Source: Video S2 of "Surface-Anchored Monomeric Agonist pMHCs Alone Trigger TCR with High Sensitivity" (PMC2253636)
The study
The authors build artificial antigen-presenting surfaces, such as glass-supported fluid lipid bilayers carrying chosen proteins, and use them to ask what is needed to trigger the T cell receptor of mouse CD4+ T cells.

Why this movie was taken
It is the condition without any peptide-MHC, for comparison with bilayers carrying the agonist IEk-MCC. Primed CD4+ T cells from AD10 TCR transgenic mice, loaded with the calcium dye fura-2, are introduced onto a nickel-NTA bilayer carrying GFP-HisTag only. The methods of this series also mention the adhesion protein ICAM-1; whether it is present here is unclear. Pseudocolour shows intracellular calcium as the 340 nm/380 nm ratio (higher ratio, more calcium); no colour key is given. One panel, 40x objective, 25 °C. Images every 5 s; the caption says for 30 min, but the file has about 251 distinct frames (about 21 min if none were skipped). Playback is stated as 25 times real time. No clock or scale bar.

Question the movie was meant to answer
Does intracellular calcium in the T cells change over time on this bilayer, and if so in which cells and when?

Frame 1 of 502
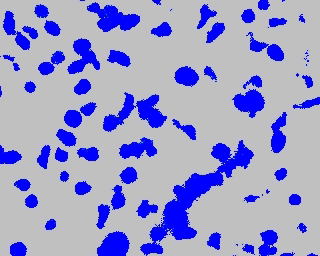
Primed CD4+ T cells carrying one transgenic receptor, AD10, are settling on a fluid bilayer that offers them GFP but no peptide-MHC. From other work, when this receptor binds agonist such as IEk-MCC, Lck phosphorylates the CD3 and zeta chains, ZAP-70 is recruited, and LAT-bound PLCγ1 produces IP3. IP3 empties the ER store, and STIM1 then opens Orai1 channels, so cytosolic calcium rises within seconds to minutes and can stay high while signalling lasts. Fura-2 reports that rise as a higher 340/380 ratio. The bilayer here should lack the first step, so the experiment asks whether landing, crawling, contact with GFP-coated lipid or contact between T cells can raise calcium without it.

At the start the population appears to be at rest: practically every cell, single or clumped, sits in the same ratio band, presumably the lowest since no key is given, and none stands out as a responder. Small differences within that band would be hidden. Many cells are round, while others are elongated or drawn into a thin tail, which suggests that some are polarised and perhaps crawling, though one frame cannot show movement. Several cells touch in clusters, including a large chain, yet these share the low ratio, so contact alone is not visibly raising calcium now.

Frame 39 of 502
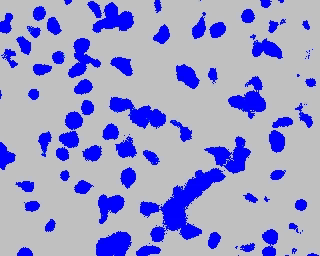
The cells are mechanically active while their calcium stays low. Over roughly 95 s (about 19 images at 5 s), all of them, crawling or still, remain in the bottom ratio band, so shape change and contact with this bilayer do not drive a visible calcium rise.

Many cells remodel their outline without going far. A long, curved cell pulls away from a round neighbour, shortens, then joins the pair beside it. Other cells link into a short chain and come apart again, and a row of touching cells splits into two. These contacts form and break within tens of seconds with no ratio change, which strengthens the earlier point about contact. Several round cells barely move.

Actin protrusion and myosin contraction, which can run on resting calcium, probably power this. Whether LFA-1 on ICAM-1 gives traction is unknown, and 25 °C would slow movement. So far nothing indicates receptor triggering, though a small rise within the band would be missed.

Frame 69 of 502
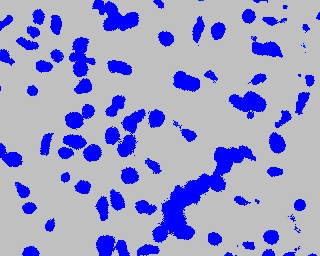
The T cells keep reshaping and exchanging neighbours while their calcium stays at rest: over about 75 more seconds no cell body leaves the lowest ratio band. In the central row, three cells stay pressed into one continuous chain for about 45 s; then one end cell lets go, and the other follows about 20 s later. The middle one stays elongated and soon meets a cell below. The large chain gains a small group at one end and a round cell at the other, yet its members stay low despite prolonged contact.

An angular cell above the row becomes round. In other work, a calcium rise makes crawling T cells stop and round up, but this one rounds without a visible rise, so it probably just lost polarity or adhesion. Another cell's body edges away from its thin tail, which stays put, perhaps an anchored uropod. A few slightly higher specks flicker in thin tails, where weak dye signal makes the ratio noisy, so they are not evidence of triggering.

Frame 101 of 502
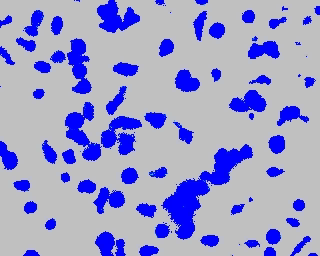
The T cells keep calcium at rest for about another 80 s, roughly 4 min in total, while their motility continues. In other work agonist usually raises calcium within a minute or two of contact, so this long silence fits a receptor that is not being triggered. No cell here yet proves that the dye would report a rise.

In the central group, one cell swings its long axis round and pulls off the neighbour below. Lower down, one of a pair rounds up against the other, again without a rise. The large chain breaks, rejoins within about 15 s, then bunches up at its lower part as a round cell separates. The tailed cell pivots about its fixed tail, supporting an anchored uropod.

Faint specks near the lower edge give way to solid cell outlines, perhaps cells settling into focus; they too are low. One thin cell repeatedly shows slightly higher pixels at one end, probably weak-dye noise, though a local calcium signal cannot be excluded.

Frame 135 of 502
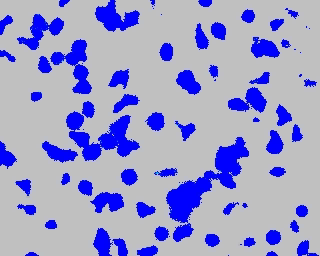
The T cells still hold calcium at rest, now for about 5.5 min in total, while about 85 s more of shape change and contact leaves every cell body in the lowest band. In the central group, the long cell lying above its neighbours swings upright over about 40 s and presses against two of them. Its tip also briefly touches the angular cell beside it, which rounds up without a rise. On the far side of the group, an elongated cell broadens, turns and joins a smaller one, equally silently.

Elsewhere a round, still cell draws out into a pear shape, so round cells here are not permanently arrested, and rounding is probably a reversible loss of polarity. A body with a side extension stretches and resolves into two separate outlines, more likely two overlapping cells parting than a division at this speed.

The thin cell keeps its few higher pixels at the same end. That persistence leaves a local signal possible, but nothing spreads through the cell, and its thin, weakly labelled edge still favours noise.

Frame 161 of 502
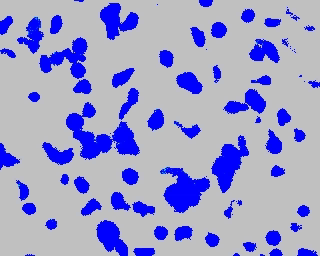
The T cells remain at calcium rest overall, nearly 7 min in, but one cell in the group near the upper left edge flickers more than before. It has carried a few slightly higher specks since early on; about 30 s into this 65 s interval they cover more of its upper body, then weaken and partly return. The rest of its group stays low, but a round cell in the group below flickers in the same way until it merges with its neighbours. A small spontaneous release from the ER store is possible, yet faint specks in two unconnected cells fit weak dye better. Neither shows the strong, sustained rise expected from agonist.

Elsewhere, contact remains silent. The thin cell touches the large cluster, yet its higher specks stay at the far end and the cluster does not change, so nothing passes between them. The large chain separates into two compact groups. Left of the central group, a long outline splits into two cells that rejoin within about 30 s, showing that adhesion between T cells is weak and reversible. The tailed cell withdraws a side protrusion while its tail holds, consistent with anchoring at the rear.

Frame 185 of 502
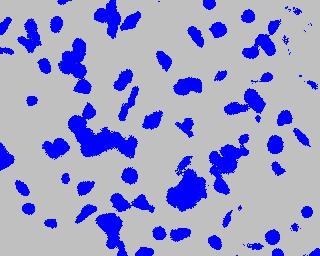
The T cells remain at calcium rest, now almost 8 min in, and the one possible responder has faded. In the upper-left group, the speckled cell keeps its slightly higher pixels for roughly the first 40 s, then matches its low neighbours as its outline narrows and shifts. A small, self-ending ER release remains possible, but weak dye signal in a thinly spread cell explains it as well; either way, it did not grow into the sustained calcium entry expected from agonist.

The thin cell comes away from the large cluster and swings upright. Its higher pixels turn with the same end, so they belong to that region of the cell rather than to contact with the cluster, probably a thin, weakly labelled edge.

Shape and calcium still vary independently. On the right, a pear-shaped cell rounds up while a nearby compact cell stretches into a spindle, both silently. The central group closes its gaps into one continuous chain, and a cell draws out from the compacted large chain, also without a rise.

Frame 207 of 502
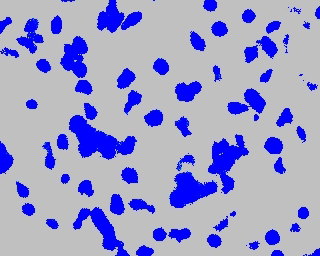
The T cells hold calcium at rest for another 55 s, to about 8.6 min, while adhesion and polarity keep turning over. The thin cell by the large cluster bends into an arch, and its speckled, narrow limb touches the cluster for most of the interval, roughly 45 s, before coming free. The cluster stays low throughout, even though this time the speckled part itself makes contact. The speckle again follows the thinnest part of the cell, which favours weak dye over a local calcium signal.

The tailed cell draws its body up to its own tail: the visible tail shortens to a stub, but the tip stays almost exactly where it has been since the first frame. The rear anchor is therefore holding, and the body has probably been pulled toward it by myosin contraction.

In the last 20 s or so, a cell or broad protrusion pushes out from the large cluster toward its neighbour. The pair left of the central group separates, one cell thinning as it goes. Above, a spindle-shaped cell rounds up within about 20 s and stays round. All of this happens without a visible rise.

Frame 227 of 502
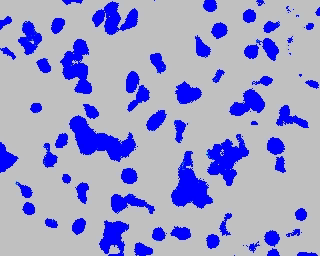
The T cells still hold calcium at rest, now about 9.4 min in, while several switch polarity over another 50 s. Two round cells near the centre lengthen, one into an oval and the other into a waisted shape, while an angular cell on the right rounds up. Polarity is therefore changing in both directions without calcium, probably through local actin and myosin activity.

The large cluster pulls back its extension within about 25 s, and neither it nor its neighbour responds. The thin cell closes onto the cluster again and straightens, yet its higher specks stay in the narrow limb and do not spread. The upper-left cell speckles again, most strongly midway, then weakens. Its recurrence would fit small repeated ER releases or a thin cell with noisy dye, but not sustained Orai1 entry.

At the lower edge, the bottom cluster, which had stretched into a long diagonal mass, sheds the cell on its arm and compacts within about 20 s; the freed cell becomes oval, again silently.

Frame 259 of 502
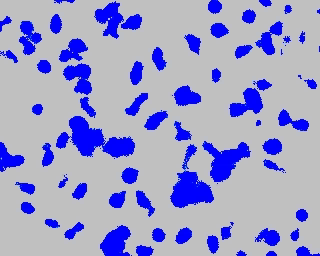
The T cells keep calcium at rest through another 80 s, to about 10.8 min, even as they loosen and rebuild contacts. In the central group, the right-hand portion draws in its projection and separates as a compact oval only near the end. The ragged cluster to its right closes its internal gaps within about 30 s, then reshapes into a solid mass with two arms. Neither responds, so tighter packing is no better a trigger than loose contact.

The thin cell moves its body off the large cluster while its limb keeps touching it on and off. Its broader end meets the tailed cell above, now spindle-shaped, for about 25 s, briefly bridging cluster and cell; none of the three responds. The spindle-shaped cell meanwhile lengthens away from its old anchor point and its tail becomes visible again, so that anchor never let go. The thin cell's few higher specks remain mainly in the narrow limb, still favouring weak dye over a spreading calcium signal.

Below, a round cell and its tailed partner separate early; this lower tailed cell later swings its body while its tail tip stays nearly in place, probably another anchored uropod. The upper-left cell speckles briefly again, without sustained entry. More than ten minutes of silence fits untriggered receptors, but dye responsiveness remains untested here.

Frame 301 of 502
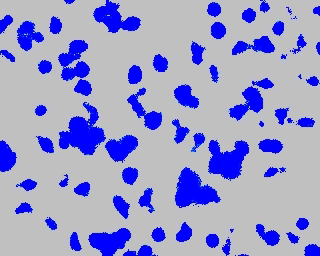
The T cells keep calcium at rest for another 105 s, to about 12.5 min, while the thin cell shows more clearly how it is built. It leaves the large cluster body-first, dragging its narrow limb behind, and its body rounds against the spindle-shaped cell above for about 25 s before parting. The limb shortens meanwhile, probably a uropod retracted by myosin contraction. Its higher specks stay in this trailing part while the thicker body is uniformly low, which again favours weak dye over calcium spreading through the cell.

The central group takes in a curved cell from above and a small one beside it, while its right-hand portion bridges back, then separates as a heart-shaped mass. The large cluster draws into a triangle and then notches. Lower down, the lower tailed cell reshapes around a nearly fixed tail tip, supporting rear anchoring. None of these new contacts raises calcium, so the adhesions form and break without visible receptor signalling.

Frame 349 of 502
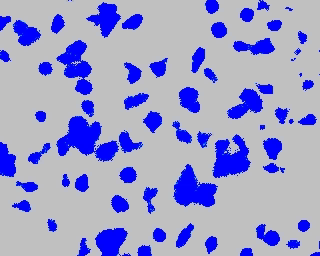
The T cells keep calcium at rest in their cell bodies for another 2 min, to about 14.5 min, but from about the start of this interval slightly higher specks become several times commoner. They appear on about five cells at a time instead of one or two, almost all at thin processes and rims, chiefly near the centre and lower left. No cell interior fills in, so weak or fading dye at thin margins is the likeliest cause; a slow, very small calcium drift there cannot be excluded.

Partners are exchanged in full view. The heart-shaped mass proves to be two cells: they part within about 40 s, and the left one presses into the central group for roughly a minute before coming away as an oval. Its former partner rounds up, then sends out a side arm. Neither responds to gaining or losing a neighbour.

Lower down, an elongated cell is briefly joined to the bottom cluster by a narrow neck, then withdraws and becomes oval, as if a thin adhesion stretched and let go. A round cell and an oval one above the centre sprout pointed protrusions late on, again silently.

The thin cell shortens into a wedge, its specks staying in the shrinking limb, and the lower tailed cell shows the same in its tail.

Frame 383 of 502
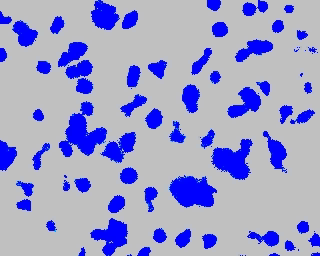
The T cells keep calcium at rest for another 85 s, to about 16 min, as the compact clusters contract and remodel. The ragged cluster pulls its two arms together: the gap between them shrinks over about 40 s and opens out, then the left arm merges into the mass while the right one persists. The large cluster below flattens its peak into a broad oval, whereas the bottom cluster goes from compact to lobed. Actomyosin tension and cell-cell adhesion probably drive these shapes, and the ratio stays low throughout.

To the right, a pear-shaped cell joins the small tailed cell below and a small body above, making one long outline within about a minute. In the central group, the oval cell pairs with the neighbour that had sent out an arm, now withdrawn, while another cell separates at the far side. All are silent.

A wedge-shaped cell rounds up and lengthens again. Scattered higher pixels remain at edges of small, thin cells, still favouring weak dye.

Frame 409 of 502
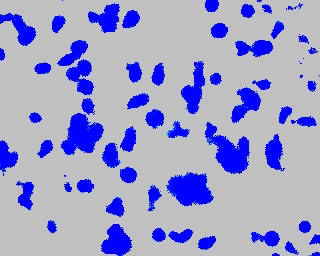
The T cells keep calcium at rest for another 65 s, to about 17 min, while new contacts again fail to trigger them. Above the centre, a spindle-shaped cell broadens into a wedge, swings upright and reaches the larger cell body below by about 55 s. A side process stays behind at its upper end, thins to a speck and disappears, probably a trailing process that retracted or became too faint to register. Neither partner responds.

Beside the ragged cluster, a small cell touches briefly, backs off, then is joined again as the cluster extends a new left shoulder toward it. Its higher pixels sit at the tapered end facing the cluster, but persist while the two are apart, so contact does not cause them. The three-pronged cell nearby shows similar specks in its thin arms, still favouring weak dye.

At lower left, two cells merge outlines within about 30 s. The bottom cluster withdraws its side arm and compacts, probably by actomyosin contraction, also silently.

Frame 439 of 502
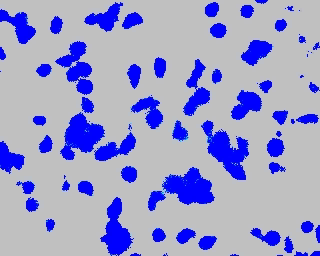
The T cells keep calcium at rest for another 75 s, to just over 18 min, as several adhesions made earlier let go. The upper cell that had swung onto a larger body above the centre peels away after about 50 s, and its former partner goes from pear-shaped to elongated. At far right, the long outline resolves into a round cell with a small body above and another below, confirming that it was several cells in contact. None of them responds.

The ragged cluster first nearly closes the gap between its arms, then reopens it and pushes out a lower limb over about 40 s, either a protrusion or a cell sliding along its neighbours. The large cluster below loosens into lobes, its upper rim faintly speckled, and the bottom cluster gains the cell above it, also silently.

The three-pronged cell, which is the old tailed cell, comes nearest to a response: higher specks reach about a sixth of its outline at about 17.9 min, mostly in one arm and along the lower margin, and halve within seconds as it compacts. Its interior hardly joins in, so weak dye at thin edges still explains this best, though a faint local calcium signal cannot be ruled out.

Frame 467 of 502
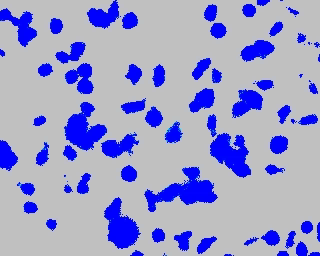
The T cells keep calcium at rest for another 70 s, to about 19.4 min, while one brief adhesion runs its whole course. The small cell above the ragged cluster presses broadly onto it within about 10-20 s, draws back to a narrow neck by about 35 s, reattaches and then thins to almost nothing. Neither partner responds, so even a wide T cell contact does not trigger.

In the large cluster below, the left lobe stretches out and joins the small cell beside it by about 60 s, while the upper lobe narrows at its base and spreads at its tip, probably a cell pulling away. The bottom cluster rounds from a long mass into a near-disc, perhaps by shared cortical tension. The curved cell near the centre leaves its round neighbour and straightens, also silently.

The former three-pronged cell becomes a compact body with a short tail, yet its higher pixels stay at the rim. Weak dye there, or movement between the two excitation exposures, explains this better than calcium entry.

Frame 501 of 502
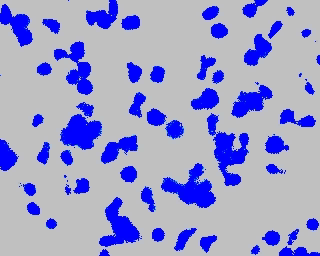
The T cells end the movie as they began, with calcium in their bodies at rest, after another 85 s and roughly 21 min in all, while adhesions keep turning over. The bottom cluster's near-disc lasts only seconds: it flattens and the cell above lets go by about 30 s, then rejoins by about 70 s as a side arm extends. That shape was therefore a passing arrangement.

The large cluster loses the small cell it had just captured within about 30 s. The ragged cluster's lower limb draws out to a narrow neck with a rounded end, probably a cell pulling away. None responds. The short-tailed cell rounds up, and its higher specks remain at the rim, consistent with an edge effect.

Without peptide-MHC, neither this bilayer, crawling nor T cell contact produces a visible sustained rise, which fits untriggered receptors. The result also bears on the nickel lipid itself, which in other work can trigger calcium in Jurkat cells through the T cell receptor (PMC7859345) but does not visibly do so here. In the companion movie with IEk-MCC mixed 1:1,000 into GFP, many cells respond, the first within about a minute of its start and most widely at about 4.4 min, so the assay can report triggering, although the cells in this field were not themselves tested.

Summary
CD4+ T cells use the AD10 receptor to detect agonist peptide-MHC. In other work, binding drives Lck, ZAP-70 and PLCγ1 signalling, ER calcium release and Orai1 entry, which fura-2 reports as a higher ratio. This bilayer lacks peptide-MHC, so that first step should be missing. From the first frame to about 21 min, the cell bodies stay in the lowest ratio band.

The cells are far from inert. They elongate, round up, pivot about anchored tails, and make and break contacts within tens of seconds. One cell near the centre keeps its tail tip in almost the same place for at least 12 min while its body swings around it and draws up to it. The large chain present at the start has split into compact groups by about 6 min. The central cells form a continuous chain by about 7.5 min, then exchange partners until the end. Actomyosin and weak cell-cell adhesion probably drive this at resting calcium. Slightly higher specks flicker in an upper-left cell, mainly between about 5 and 13 min. From about 12 min, specks at thin processes and rims become several times commoner near the centre and lower left, without spreading through any cell.

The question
No cell shows a visible sustained calcium rise at any time. Frames 1, 135, 227, 383 and 501 (0, 5.6, 9.4, 16 and 21 min) show the same low band in round, elongated, isolated and clustered cells, and the frames between them agree. Higher specks cover well under 1% of cell area throughout, and at most about 18% of one cell, briefly, at 17.9 min. In the companion movie with IEk-MCC mixed 1:1,000 into GFP, raised calcium spreads to about 40% of cell area at 4.4 min and fills responding cells almost completely. The movie therefore answers clearly for large, sustained responses, but only partly for small ones: changes within the band are hidden, and the late rim specks are probably weak or fading dye rather than calcium. Many cells are already in place at frame 1, so a rise on first landing could be missed. The companion movie shows that the assay can report triggering, but these individual cells were never challenged. Together, the two movies support a need for agonist peptide-MHC.

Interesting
1. The nickel lipid is silent here. In other work, ligand-free bilayers with 2-10% nickel-chelating lipid raised calcium in 24-60% of Jurkat cells, mainly through the T cell receptor, and albumin blocking cut this to 11% (PMC7859345). The silence is clear; protein covering the lipid, or a difference between primed mouse cells and Jurkat, is a guess. Test: vary GFP-HisTag density and nickel lipid, with and without albumin.

2. T cells touch repeatedly without triggering. CD4+ T cells can display peptide-MHC taken from antigen-presenting cells (PMC7972993), so the silence suggests that too little agonist is shown to neighbours. The silence is clear, the explanation a guess. Test: stain for surface IEk, or add IEk-MCC-loaded T cells as a positive control.

3. Polarity switches both ways without a visible calcium rise, so rounding need not be a calcium-driven stop signal. I am fairly sure of this, within the band's resolution. Test: buffer calcium with BAPTA or block Orai1, then inhibit myosin II or ROCK, and score shape.

4. Some cells stay round and nearly fixed for 21 min, such as one below the central group, while neighbours keep reshaping. They may differ in activation state, adhesion or health. Test: vary ICAM-1, block LFA-1, add a viability dye, and end with ionomycin to check the dye in each cell.

